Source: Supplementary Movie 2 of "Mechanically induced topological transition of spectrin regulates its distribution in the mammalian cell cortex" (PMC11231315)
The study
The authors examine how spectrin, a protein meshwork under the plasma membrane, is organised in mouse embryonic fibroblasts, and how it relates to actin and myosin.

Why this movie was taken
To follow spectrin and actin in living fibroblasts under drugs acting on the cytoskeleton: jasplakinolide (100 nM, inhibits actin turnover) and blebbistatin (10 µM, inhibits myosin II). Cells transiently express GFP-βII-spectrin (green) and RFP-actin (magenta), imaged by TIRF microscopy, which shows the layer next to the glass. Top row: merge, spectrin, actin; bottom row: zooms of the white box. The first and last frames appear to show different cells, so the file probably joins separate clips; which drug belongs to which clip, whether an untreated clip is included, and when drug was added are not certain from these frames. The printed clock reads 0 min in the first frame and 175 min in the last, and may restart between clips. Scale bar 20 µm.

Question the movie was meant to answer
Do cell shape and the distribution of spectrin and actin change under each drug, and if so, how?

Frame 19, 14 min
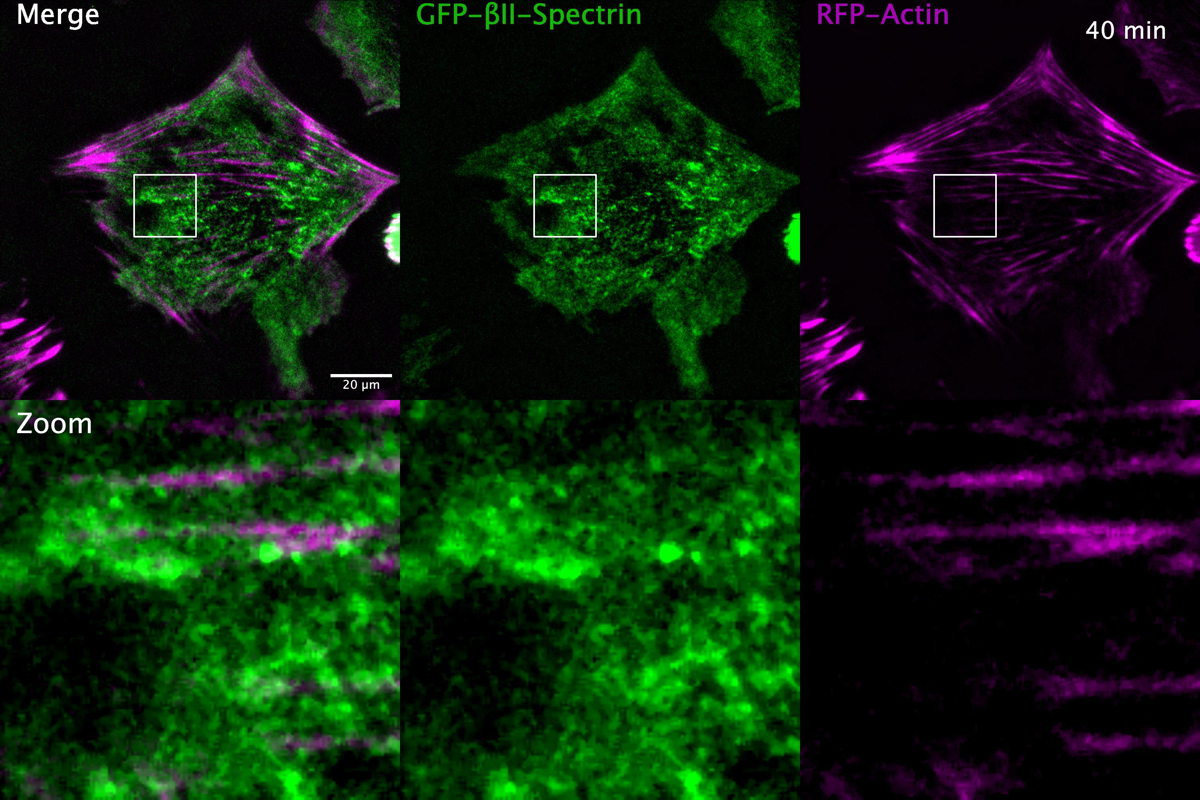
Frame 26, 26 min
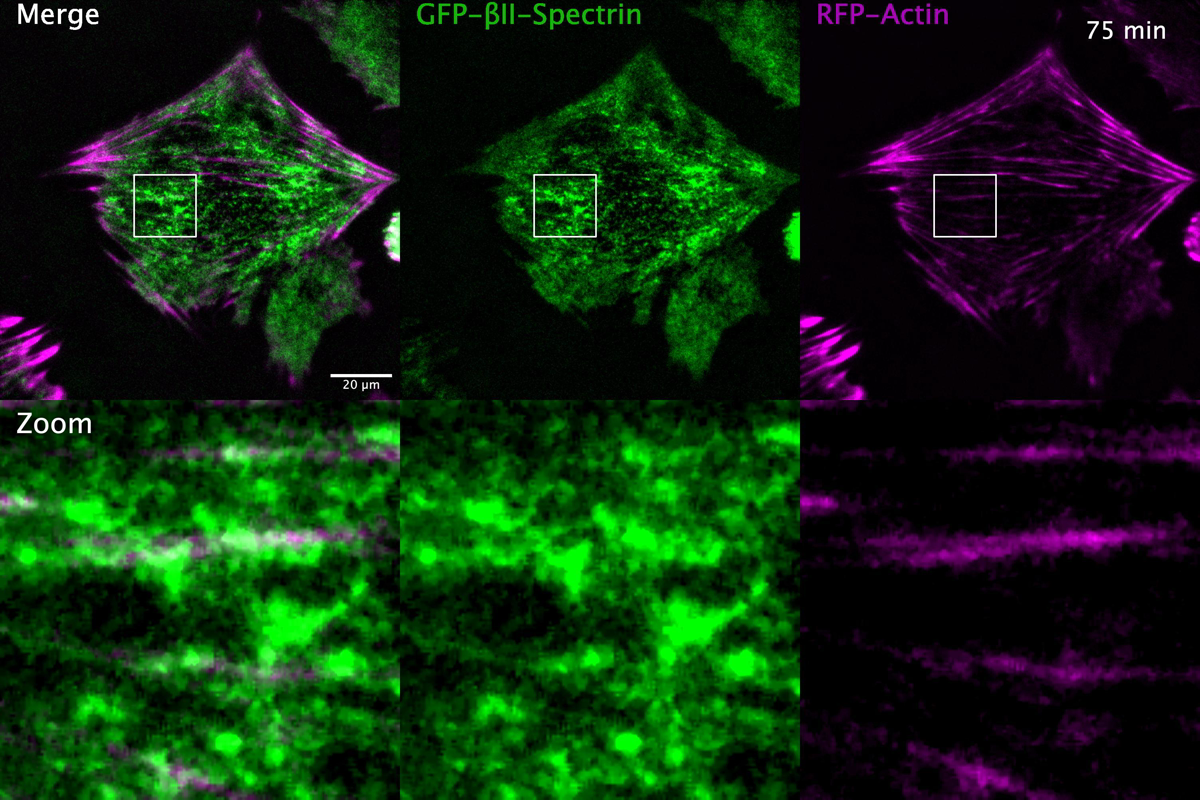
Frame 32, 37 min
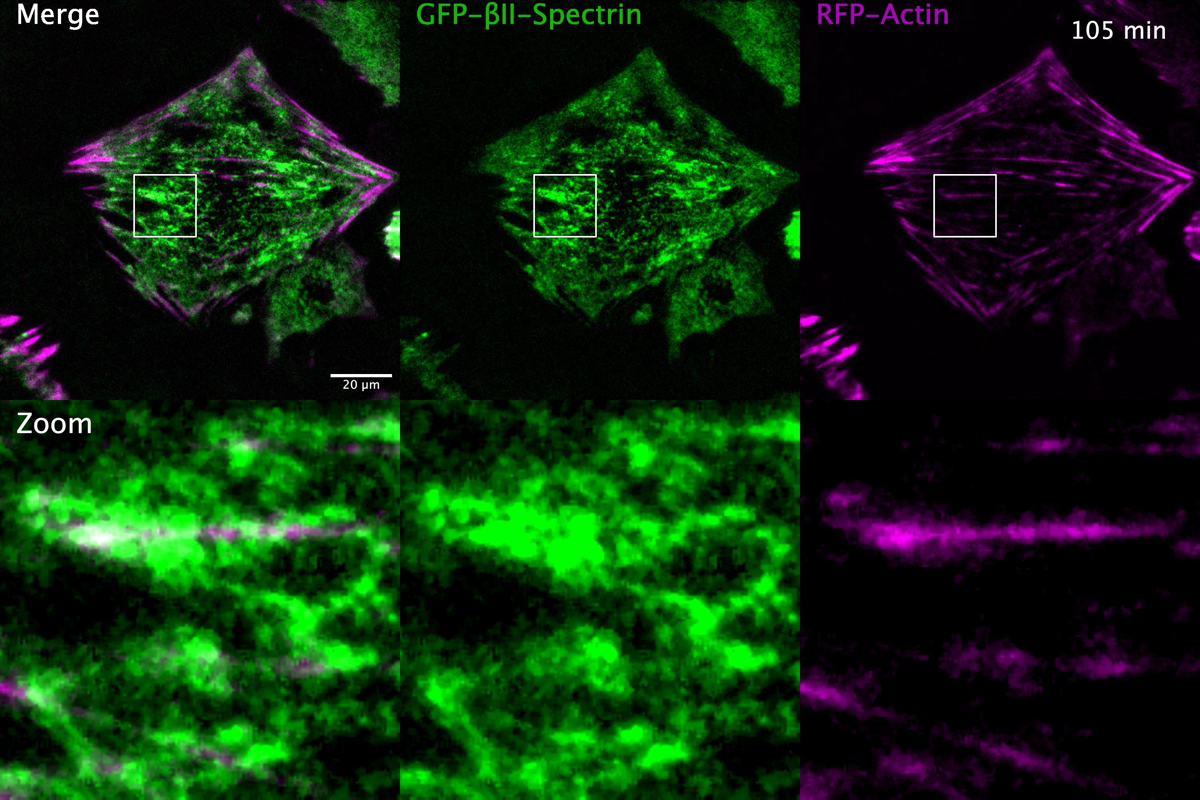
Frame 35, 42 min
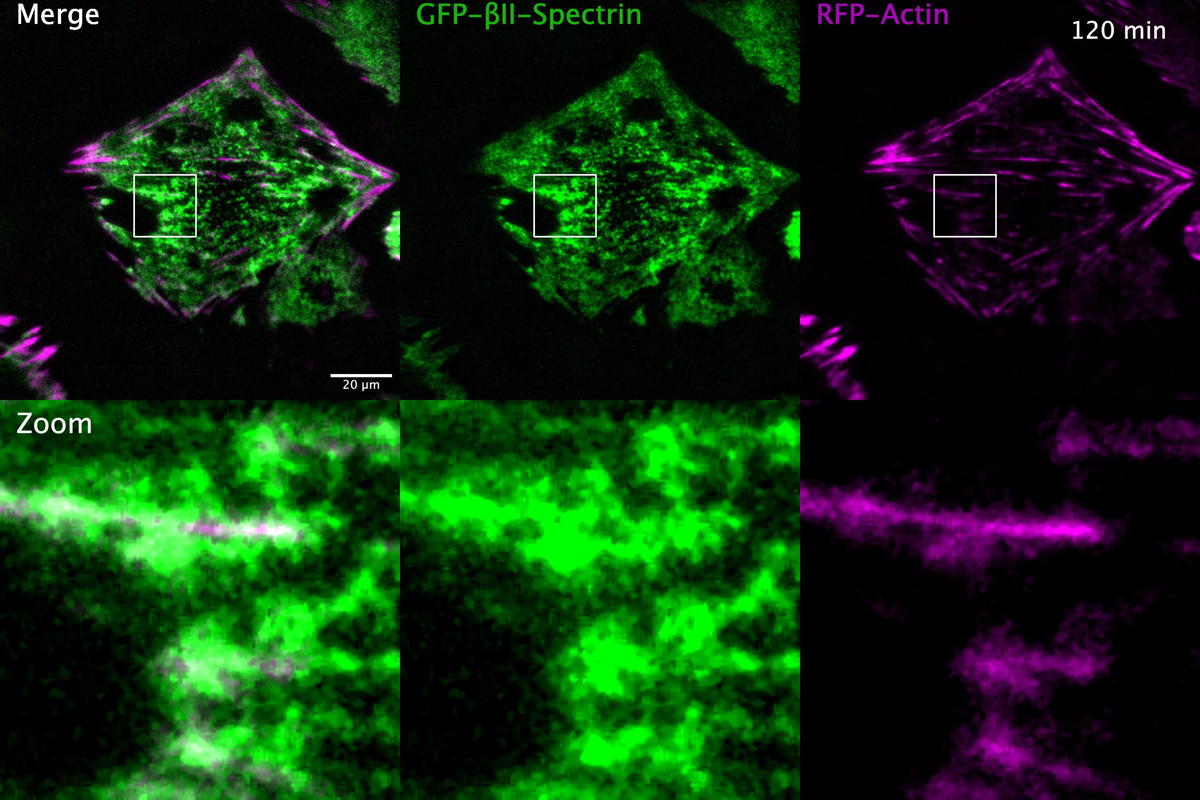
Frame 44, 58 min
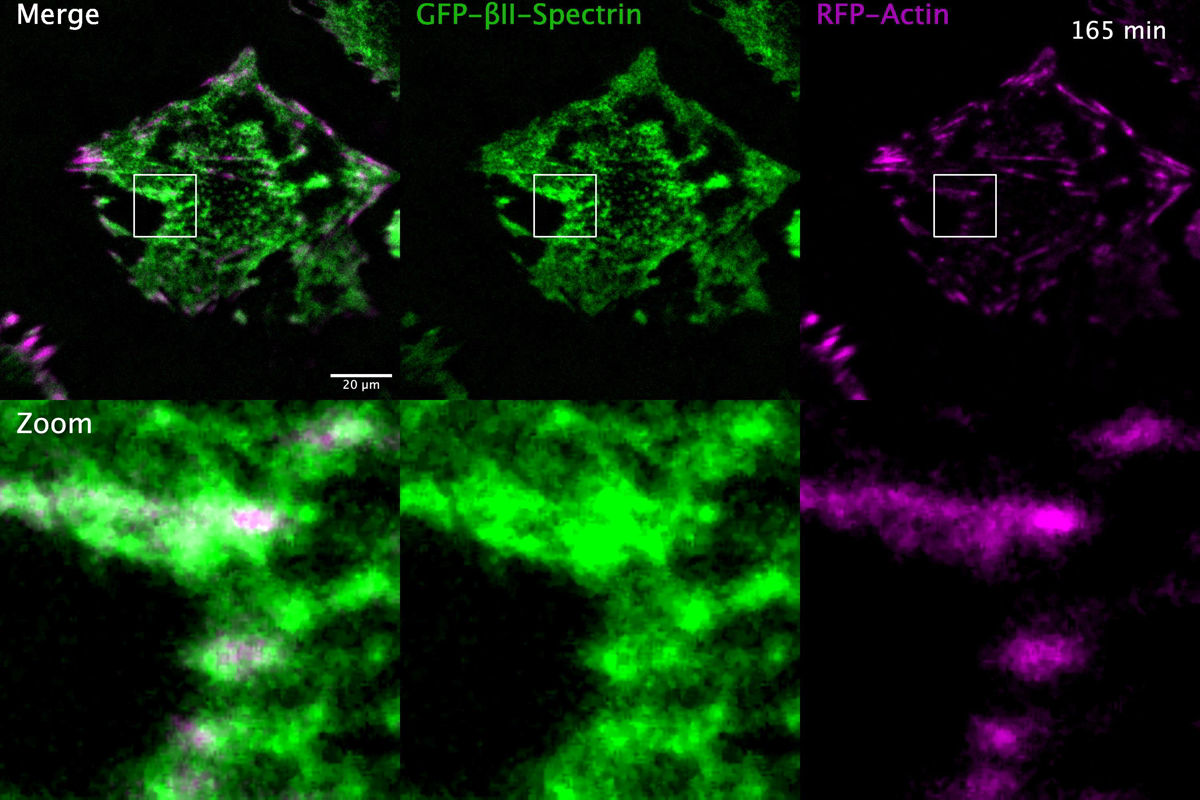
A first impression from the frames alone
Holes in the cortex appear or sharpen at separate sites at nearly the same time, then stop growing quickly, with no actin cable around the rim. Seen: between 105 and 110 min on the printed clock a sharply bounded area empty of both markers opens in the zoom. Gaps near the upper and right corners sharpen or widen over about the same minutes. The zoom hole then grows slowly, with a rounded border that has dense spectrin and only isolated actin foci along it. Known: thin cell sheets can open by dewetting, fast at first and then stalling, and stalling is often linked to a contractile rim. Inference: stored tension may be released when a connected network fails. The near-synchrony across distant sites suggests a cell-wide threshold rather than one broken adhesion, and a condensed spectrin rim or static actin foci may limit further growth. Lifting of the membrane out of the TIRF layer would look similar.

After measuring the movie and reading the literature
Gaps open beneath one jasplakinolide-treated fibroblast
In one fibroblast filmed under jasplakinolide, a drug that stops actin turnover, gaps lacking both spectrin and actin opened in the layer next to the glass, most of them within about 45 minutes; whether they are true holes or lifted membrane, and what caused them, was not tested.

The clip holds one measured fibroblast, with no membrane, adhesion or myosin marker, so it can show that gaps appear but not what they are or why.

They do appear. As stress fibres thin and spectrin condenses, spectrin falls within one 5 min interval at 3 of 4 gap centres (one of them weakly) and more gradually at the fourth. All four reach the outside-cell level in both markers. Splices, drift and overall fading do not account for the opening. The zoom gap goes from 17.7 to 42.7 um2 between 105 and 110 min, then slows to 117 um2 at 260 without stopping. The upper and right gaps nearly plateau by 130 min and a fourth by 160. Late growth could be inflated by fading.

Synchrony is loose. Six of 12 lost patches have their median at 110-125 min and six do not; several are edge retractions. A slit beside the zoom was open by 95 min, dark areas existed at 0 min, smaller losses came earlier, and a neighbouring cell lost ground at 100-110 min. Common drug timing is enough; a threshold within one network is not required.

At the one rim profiled there is no continuous actin cable, but a diffuse actin band lines part of it before breaking into foci. The dense spectrin beside it was there beforehand.

The untreated movie warns against calling these holes. There, about 200 um2 is TIRF-dark, part of it in actin too, while EPI shows the cell present at all four times tested. Against lifting alone, expansion and confocal FRET pictures of other treated cells look perforated or indented. I lean only slightly to true gaps.

The likeliest cause, inferred, is contraction with failing adhesion. The paper states that contractility is not blocked by this drug and that stress fibres disassemble as clusters grow. One blebbistatin cell shows almost no enclosed dark area, but it is a different cell, and no late-blebbistatin test exists.

Figure 4C shows this cell with gaps at 150 and 200 min and plots cluster area only. Jasplakinolide rounding is known in RPE1 cells. Endothelial tunnels follow actomyosin relaxation and build a cable. What remains new is a gap timetable and a rim description from one cell: modest, and largely expected of the drug.

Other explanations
1. Ventral membrane lifts out of the TIRF layer (about 45% for at least some sites; compatible with contraction). For: in untreated Movie 1, 182-239 um2 is TIRF-dark while EPI there is 0.88-1.12 of the cell median at 4 of 4 times; 76-136 um2 of it is dark in TIRF actin too. Against: mean actin in those patches stays above outside (6-9 versus 2-4), whereas the gaps here match outside; fixed expansion and confocal FRET pictures of other treated cells look perforated or indented.
2. Network failure at a cell-wide threshold, about 10%. For: 6 of 12 patches at 110-125 min. Against: 6 of 12 outside that window; the neighbour changes at 100-110, so shared drug timing suffices.
3. Passive dewetting limited by line tension, about 10%. For: fast-then-slow growth. Against: the known endothelial case follows actomyosin relaxation and builds a cable. Viscoelastic retraction predicts the same curve.
4. Phototoxic retraction, about 10%: no matched vehicle movie. Untreated Movie 1 keeps migrating to 265 min, but exposure may differ.
5. Fading, focus, splice or display artefact, under 5% for the opening (mean spectrin 62-68 over 105-135 min, loss is local). Fading may inflate growth after about 165 min, when mean spectrin falls from 60 to 46.

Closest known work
Nearest: PMC11231315, the source (passages and figures opened): same cell, drug and gaps in pictures; only the gap timing and rim description are left as new. PMC5552318 (passages opened): 1 uM jasplakinolide turns low-density RPE1 cells from flat to round and weakly adherent; no gap kinetics or spectrin in the passages read. PMC5490010 (passages opened): endothelial tunnels by cellular dewetting with an actomyosin cable, after actomyosin relaxation; different cell and trigger. PMC7547731 (passages opened): spectrin and actin occupy complementary territories, spectrin condenses by contractility; no such gaps in the passages read. PMC10959525: search abstract only.

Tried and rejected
Box area for the left site was discarded because it includes outside background. The enclosed-hole detector is not specific: 0-242 um2 untreated, 9-134 in this cell up to 105 min, and non-monotonic afterwards (275-410 between 150 and 255). Exponential and exponential-plus-line fits are equally good (rms 2.08, 2.01; tau 59 or 42 min), so curve shape decides nothing. No formal synchrony test: one cell, 5 min sampling. Neighbour loss includes tail motion and polygon cropping. Rim values come from contrast-stretched zooms with up to 6.5% saturated spectrin pixels. Changed on review: the earlier statement that growth does not stop was true only of the zoom gap; the other boxes nearly plateau.

